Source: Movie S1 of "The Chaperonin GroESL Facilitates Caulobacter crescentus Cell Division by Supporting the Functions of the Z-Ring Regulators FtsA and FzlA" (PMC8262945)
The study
The authors use a C. crescentus strain in which the native control region of groESL is replaced by a xylose-inducible promoter (Pxyl-groESL). Removing xylose stops new GroESL production, so the protein is diluted as the culture grows. They ask how the cell cycle and cell envelope synthesis depend on GroESL-assisted protein folding.

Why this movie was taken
It follows FtsZ, the main structural component of the division machinery (Z-ring), in live cells during GroESL depletion. Cells carry an extra copy of FtsZ fused to eYFP (yellow-green), expressed from a vanillate-inducible promoter in addition to native FtsZ; cell bodies appear dark in phase contrast. Single merged view, no panels. Live cells were imaged on agar PYE pads at 30°C with a 100× objective. A label in the frames says frames are every 15 min; the file has 29 frames. No clock or scale bar is visible, and the time since xylose removal at the first frame is not stated.

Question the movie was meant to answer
Where is FtsZ-eYFP in individual cells over time during GroESL depletion, and how do the cells grow and divide?

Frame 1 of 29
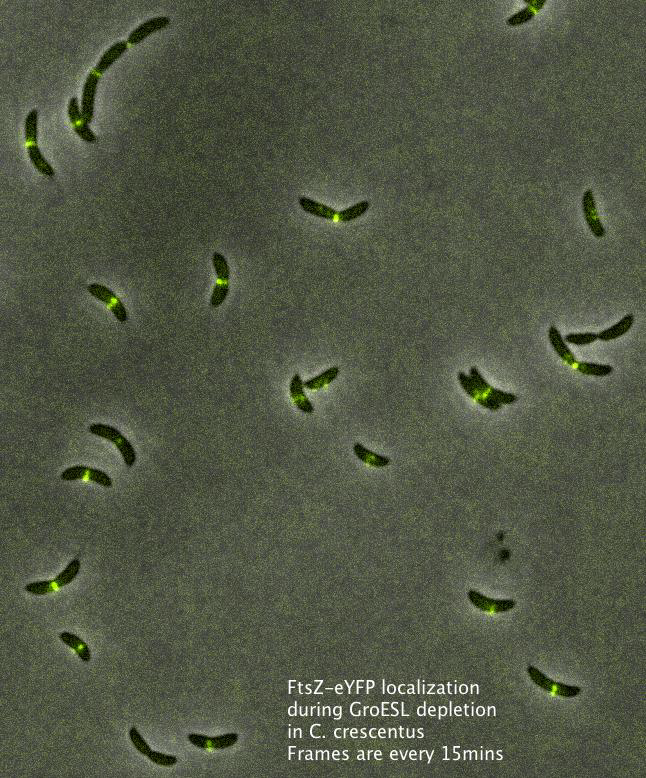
Caulobacter crescentus divides by assembling FtsZ, a tubulin-like GTPase, into a Z-ring. From other work, MipZ gradients from the two poles keep FtsZ near midcell, where the ring recruits the divisome that directs septal wall synthesis and envelope constriction, yielding a swarmer and a stalked daughter. GroESL is the chaperonin that encloses certain proteins while they fold. With xylose gone, existing GroESL is diluted by growth, so the experiment asks which step fails first: ring placement, ring assembly, or the constriction the ring should drive.

At this point the division machinery still looks largely functional. Most cells are short and crescent-shaped, and many carry one compact FtsZ-eYFP band near midcell. Several are pinched deeply at the band, so FtsZ is coupled to constriction in at least these cells. Others have a band with little pinching, while a few short cells show weaker, more diffuse signal, as expected of an unsynchronised population. Some deeply pinched pairs have little FtsZ at the junction, probably because the ring disassembles late in division.

One chain of about three linked cell bodies, with FtsZ at its junctions, may hint at delayed separation. Because depletion time is unknown, these cells are an early reference but not necessarily an undepleted one.

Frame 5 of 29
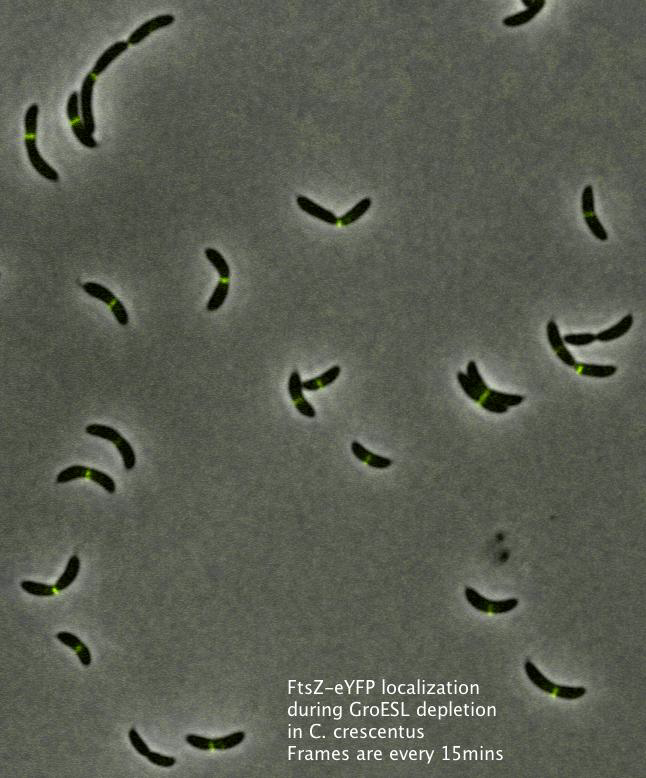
FtsZ can still assemble and hold rings, but the divisome is turning them into finished daughters slowly, if at all. Over about 60 minutes, a short cell whose FtsZ-eYFP began patchy gathers it into a narrow band near midcell, as does one in a close pair. Ring assembly and placement therefore still work, presumably with MipZ positioning intact.

Most existing rings stay where they were while the cells lengthen only modestly, and some constrictions deepen slightly. Yet I see no clear separation: deeply pinched pairs remain joined, even one with little FtsZ at its junction. Total cell area rises only about 15% in the hour, whereas healthy Caulobacter doubles in roughly 90 to 110 minutes (108 minutes for one wild-type strain, PMC5760450), so several late-stage cells would be expected to finish. This could be an early constriction or separation defect from chaperonin depletion, but adjustment to the pad could also slow everything, and slow growth at the very start favours that. The brief loss of FtsZ-eYFP in all cells at once is an acquisition gap, since the same bands return.

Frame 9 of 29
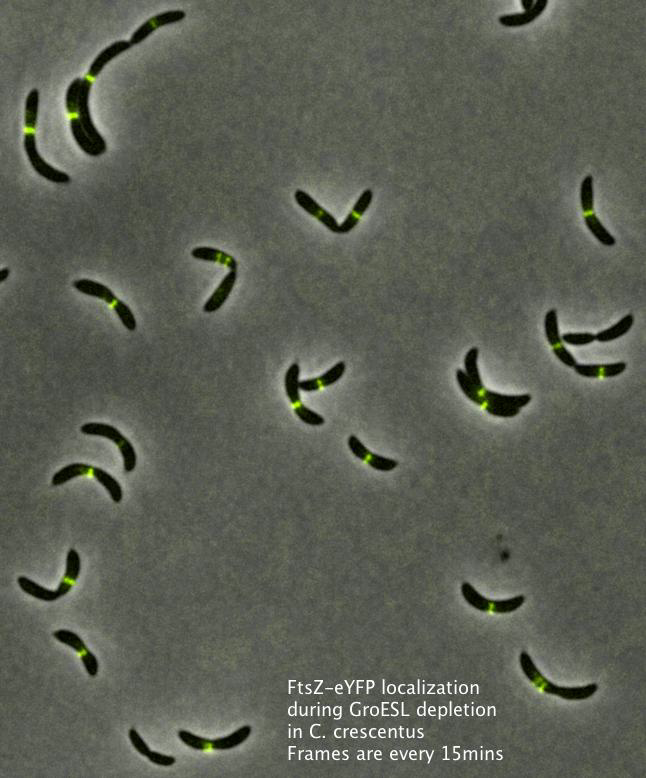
The division machinery is completing a cycle in several cells: FtsZ leaves the old division site and is reused in the daughters. In the V-shaped pair, FtsZ-eYFP leaves the junction by 75 minutes and gathers as a band in one arm, then more weakly in the other. The pair at right that began with FtsZ at its waist carries a band in each half by 90 minutes. A third, bent pair holds a bright, compact focus until the last 15 minutes, when FtsZ appears as two closely spaced bands in one daughter beside the new pole. MipZ probably clears FtsZ from these poles and steers it toward midcell.

The stall I suspected in the first hour was therefore not general, and the two deeply pinched pairs lacking FtsZ barely grow, so they may simply be inactive. The daughters still touch, so envelope separation remains unproven. Elsewhere cells elongate, rings brighten and some constrictions deepen, so remaining GroESL, or proteins already folded, still supports this cycle.

The curved cell at lower right hints at trouble: in the last 15 minutes its band abandons the waist for a site well inside one arm, although the halves are plainly not finished. That, and the closely spaced bands, could be early FtsZ rearrangement or the first placement defects.

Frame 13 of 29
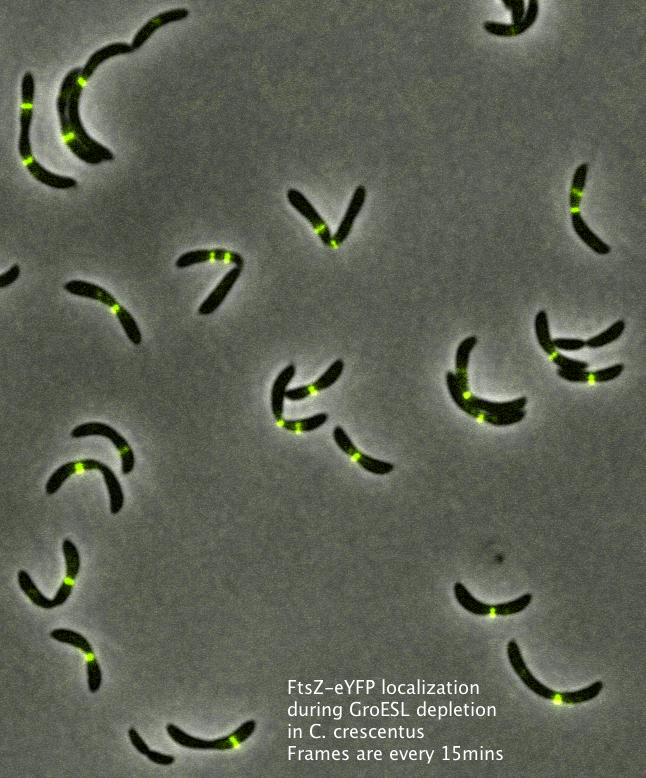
One pair finishes dividing in this hour, while in other cells FtsZ still polymerizes but its rings no longer stay at one site. The daughters at right whose FtsZ had already moved into each half now slide along each other; by 3 h their new poles have passed by more than two cell widths, so they have separated. At upper right, the waist at the original ring also keeps narrowing.

In the lower arched cell of the close pair, a second FtsZ-eYFP band appears beside the first, and the older one is gone 30 minutes later, leaving the ring well off the middle. A lone, lengthening cell near the bottom loses its midcell ring and gains one far toward an end within about 30 minutes. The curved cell at lower right does the reverse, its stray band returning to the waist it had left. In the long cell beside the chain, one ring gives way to two flanking rings, which could instead be the midcells of two unseparated daughters. The upper-right cell gains a second ring without losing its first.

FtsZ can also return to the V-shaped pair's junction after occupying both arms. That weakens my claim that MipZ excludes FtsZ there, or suggests the junction never matured into two poles. The bent pair's two bands persist for the whole hour and move slightly apart, so they are not simply coalescing.

One deeply bent cell concentrates FtsZ at its junction before a band forms in one daughter, so late-stage turnover survives. Misfolding of ring-anchoring or septal wall proteins is probable, though excess FtsZ might contribute.

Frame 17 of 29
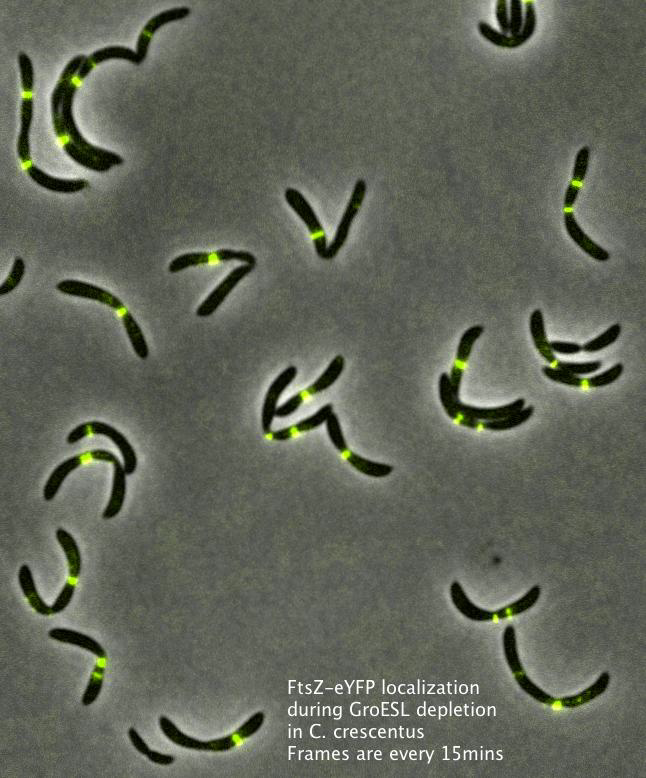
FtsZ is still turning over and re-forming rings, but new rings often assemble before old sites finish, and no further pair clearly separates beyond the one at right, whose daughters keep sliding past each other. In the stacked pair, the inner cell builds a band partway along one arm while FtsZ-eYFP fades from its bend, so polymer moves between competing sites over about 45 minutes. The upper arched cell of the close pair similarly loses a weak ring near one end and builds another nearer the opposite end, while its lower neighbour holds one bright ring. In the V-shaped pair, FtsZ clears from the junction while the second arm's band appears and then weakens, suggesting unstable assembly.

The bent pair resolves its two bands by competition: their spacing had been widening, then within 15 minutes the band nearer the new pole is lost and the other brightens, as if one site captured the polymer of both. Two cells low in the field gain a second band beside the existing one. At upper right two bands persist and move from about one and a half to more than two cell widths apart, consistent with wall growth between them, while both sites remain pinched.

Continued elongation makes a general biosynthetic arrest unlikely. Misfolded FtsZ regulators are a probable cause, but not all would look alike: depleting FzlA blocks constriction while Z-rings look normal (PMC5760450), so the unstable placement may need a weak anchor such as FtsA as well, or reflect extra FtsZ adding competing rings.

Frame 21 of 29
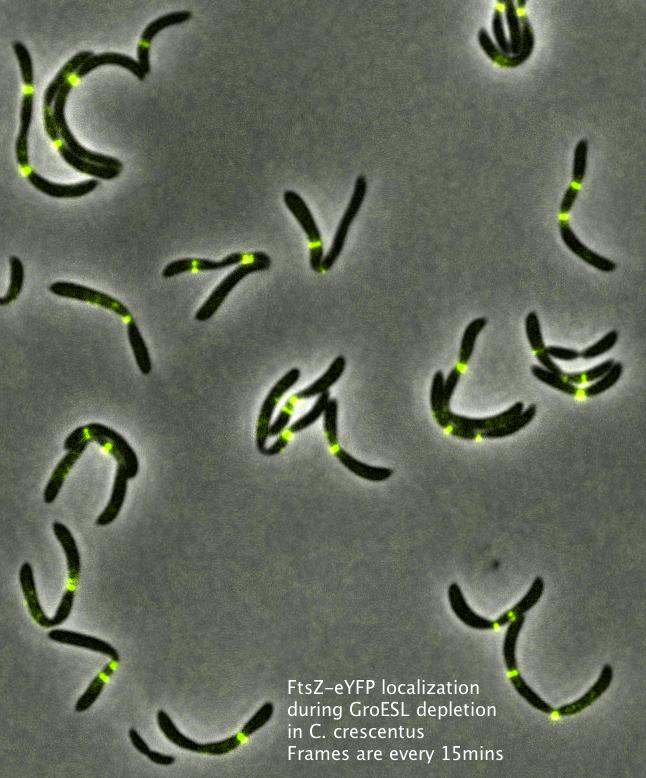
FtsZ rings still drive slow constriction at some sites, while at others the polymer relocates before the cell halves visibly part. The waist of the bent cell at left, about 80% of the cell's width at 1 h and a third at 4 h, is down to roughly a quarter; the curved cell at the bottom narrows at its ring less clearly. Healthy constriction at about 14 nm per minute (PMC5760450) would close such a waist in under an hour, so the ring here works but very slowly.

In the bent pair left of the V, whose arms now overlap, one FtsZ-eYFP band gives way over about 30 minutes to two flanking bands, with a thinned waist between them. That looks like late-stage release and reuse, but the halves stay joined. In the lower cell of the central group, FtsZ leaves its constriction, scatters as foci into the outer half, then returns to the original waist. The V pair again regains a weak focus at its junction, while its second arm loses its band and keeps lengthening. These old sites probably keep anchors that recapture FtsZ, so septation may be incomplete there.

At the outer junction of the upper-left chain, two tapered tips now lie side by side, so a second pair has probably formed separate poles. Slowly constricting fzlA mutants also make pointed poles (PMC5760450).

Paired rings persist and drift a little further apart at upper right, consistent with continued wall growth alongside impaired septal synthesis or FtsZ regulation.

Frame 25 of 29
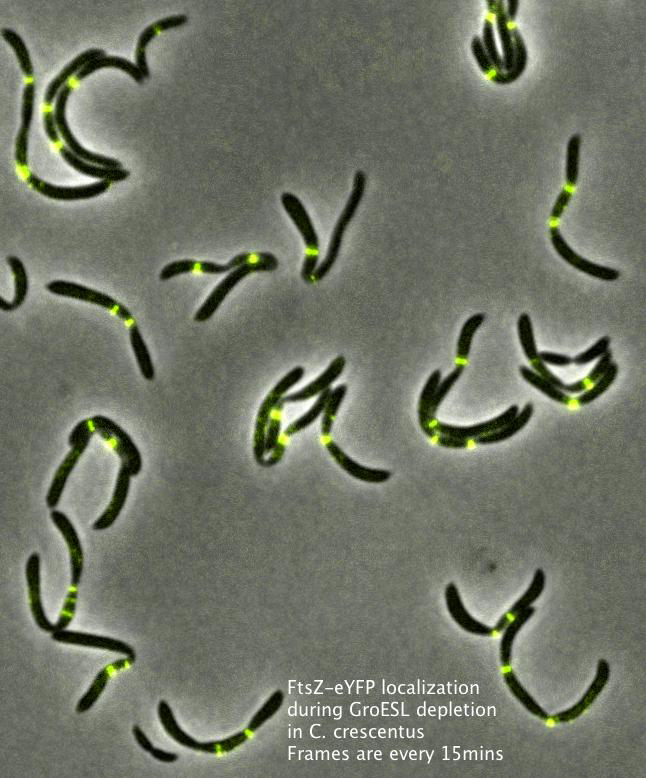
FtsZ keeps nucleating new assemblies in cells that have not finished their old division sites, so multi-ring cells are accumulating, and growth itself is now slowing. Total cell area gains only about 11% this hour, against nearly 30% between 2 and 3 h; overlapping cells hide some growth, but the isolated bent cell at left also hardly enlarges.

The bottom curved cell keeps its off-centre ring while, in the last half hour, a second forms near the middle. Likewise, the bent cell at left gathers patchy FtsZ-eYFP into a band beside its junction. In the low-left pair, one broad band resolves into about three closely spaced ones, as if filaments condense without agreeing on a single site.

Not every assembly lasts. At upper right an extra band forms beside the lower ring and is gone by the end of the hour, probably merged, while the original two remain slightly farther apart. In the cluster at far right, the ring of the cell with the long free arm fades.

I see no new separation. The left bent cell's neck thins a little further, but the waist of the bottom cell has not clearly advanced, so constriction remains very slow. Polymerization outlasts productive septation. In Caulobacter blocked after ring assembly, filaments usually hold only one or two Z-rings (PMC5760450), so paired rings alone may simply follow from long undivided cells; the shifting, closely spaced bands need something more, such as poor bundling or anchoring, or the extra FtsZ.

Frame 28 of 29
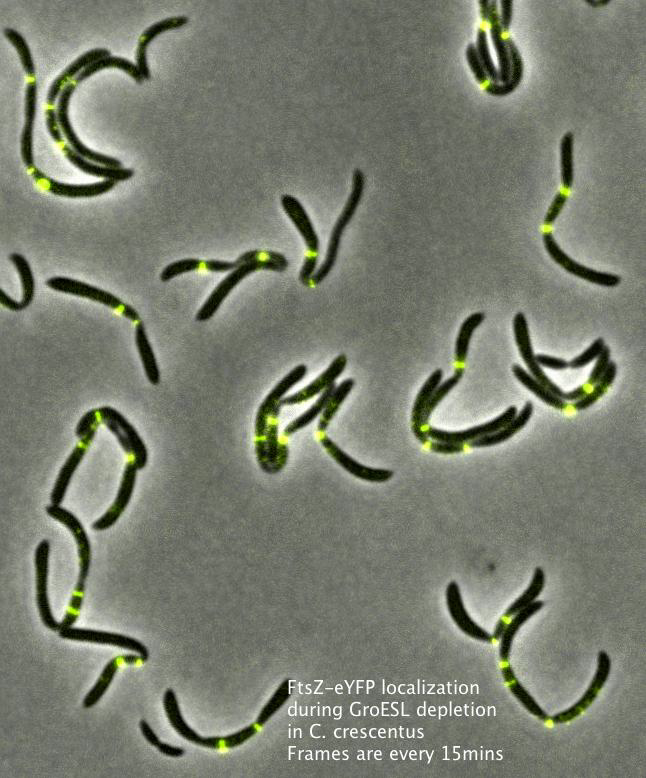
FtsZ keeps switching between neighbouring sites, and cells settle on paired rings more often than single ones. In the low-left pair, the three bands resolve into two sharp ones that last at least 15 minutes, so some condensation still works, but not selection of one site; just beyond them the arm stays thinned near where FtsZ sat an hour ago. New bands also appear in the central group's left cell and beside an existing ring at lower right. In the arched group, the overlapping cells shift in the last 15 minutes, the bright focus no longer sits at the bend, and bands now lie at the head of both arms.

Exchange can be abrupt. In the S-shaped cell at upper left, FtsZ-eYFP disperses into patches from the bend, then gathers into a compact focus nearby within 15 minutes. Monomers are therefore probably still abundant and GTP-driven turnover intact, while the cues or partners that stabilise one ring are weak.

At the left bent cell's waist, FtsZ is dimmer at the last time point while the adjacent band stays bright. The neck is no thinner than 45 minutes ago, so I read this as a fluctuation between two sites rather than release at the end of septation.

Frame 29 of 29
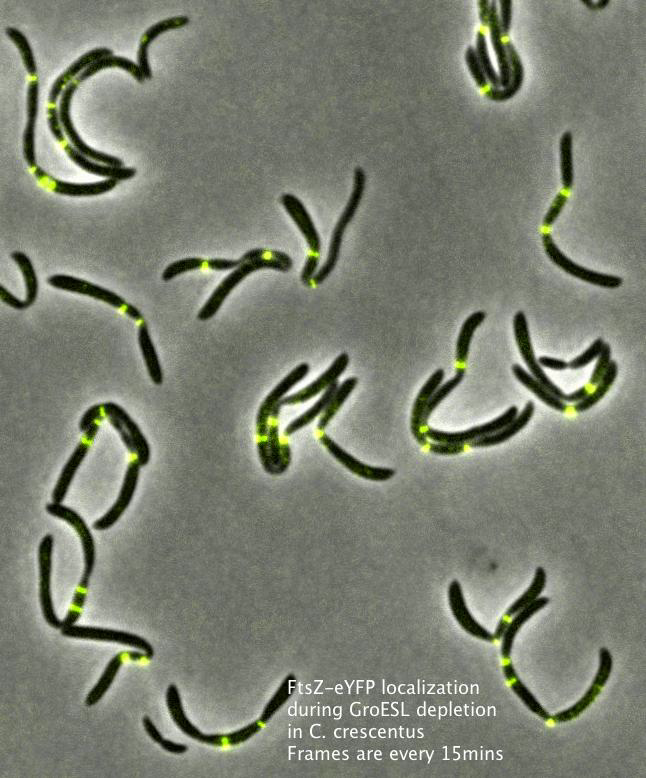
FtsZ largely holds its existing assemblies over this last 15 minutes, so several multi-ring patterns outlast the rapid exchange seen earlier. The two sharp bands in the low-left pair persist at the same spacing without merging, as do the separated rings at upper right and the paired foci in the bent cell near the bottom. In the arched group at lower left, the bands that appeared at the heads of both arms stay, and one brightens by about a third as it recruits more polymer.

At the left bent cell's waist, FtsZ brightens again, so its dimming was reversible, and the junction is probably still able to hold a ring.

About seven hours into the movie, cells are long and most halves still touch, with no new separation. Total cell area has risen only about 6% in the final hour, so growth is nearly stalling, though crowding hides part of it. FtsZ therefore remains able to polymerize while productive septation largely fails and envelope growth fades. Impaired folding of FtsZ regulators or septal wall proteins is the likely link, but localization alone cannot identify the client or exclude an effect of extra FtsZ.

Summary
Caulobacter positions and anchors FtsZ polymer so that a Z-ring can recruit the machinery that builds the septum and constricts the envelope. At the first frame most cells are short and carry one FtsZ-eYFP band, several of them deeply pinched. By about 2 h, FtsZ leaves several old sites and reassembles in both halves, as in the V-shaped pair, so one division cycle is largely carried through. From about 2.5 h the daughters of a pair at right slide past each other by several cell widths, so they divided; at the outer junction of the upper-left chain, two tapered tips lie side by side from about 5 h, so a second pair probably did.

From about 2 h, rings begin to relocate, and by 3 to 4 h several cells hold two. By 6–7 h, paired rings are common and cells are long and curved. Constriction continues but is very slow: one waist needs about 4 h to go from 80% to roughly 20% of cell width, whereas healthy constriction at about 14 nm per minute would take under an hour (PMC5760450). Growth fades too, from nearly 30% more cell area per hour at 2–3 h to about 6% in the last hour, although overlap hides some. FtsZ polymerization therefore outlasts productive septation. Impaired folding of ring anchors or regulators such as FtsA or FzlA, or of septal wall enzymes, is a probable cause. FzlA loss alone blocks constriction but leaves Z-rings looking normal (PMC5760450), so the unstable rings probably need another contribution.

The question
The movie answers the descriptive question partly. FtsZ-eYFP starts mainly as single bands near midcell (frame 1), moves into daughter halves (frame 9), then occupies off-centre or paired sites (frames 10–29). Cells elongate about threefold with slowing growth, an early division proceeds, and later constriction largely stalls without loss of FtsZ assemblies.

Separation is hard to judge where cells touch or overlap. The unknown depletion time, the 15-min interval and the absence of a xylose-supplied control prevent linking each change to GroESL level. FtsZ-eYFP signal per cell area roughly doubles during the movie, so extra FtsZ could contribute to additional rings, and localization cannot identify the misfolded client.

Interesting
The V-shaped pair loses FtsZ from its junction by 75 min, regains a focus briefly at about 3 h, and holds one again from 4.75 h to the end. Septation may be incomplete, or one daughter may hold FtsZ at its new pole because MipZ exclusion is weak. From 3 h the ring-bearing arm has several times more diffuse FtsZ-eYFP than the other, which hints that the two arms no longer share cytoplasm; yet the other arm keeps lengthening with no lasting ring. The return is clear; its meaning is uncertain. Bleaching a cytoplasmic fluorophore in one arm would test continuity, and MipZ imaging would test exclusion.

At upper right, two persistent rings move from about 1.5 to 3.5 cell widths apart between 3 and 7 h, while both sites stay pinched. Wall is probably inserted between them; in healthy Caulobacter, midcell elongation before division needs FtsZ (PMC8429850), so the rings may direct elongation without completing septa. I am confident of the spacing change, not of the mechanism. Pulses of a fluorescent D-amino acid, with and without extra FtsZ, would test it.

Two deeply pinched pairs, at the bottom and at right, show almost no growth or FtsZ-eYFP signal for 7 h; the bottom one even shrinks slightly. They may be dead, dormant or poor expressers. The lack of growth is clear. Viability dye, a constitutive reporter and xylose restoration would distinguish these.

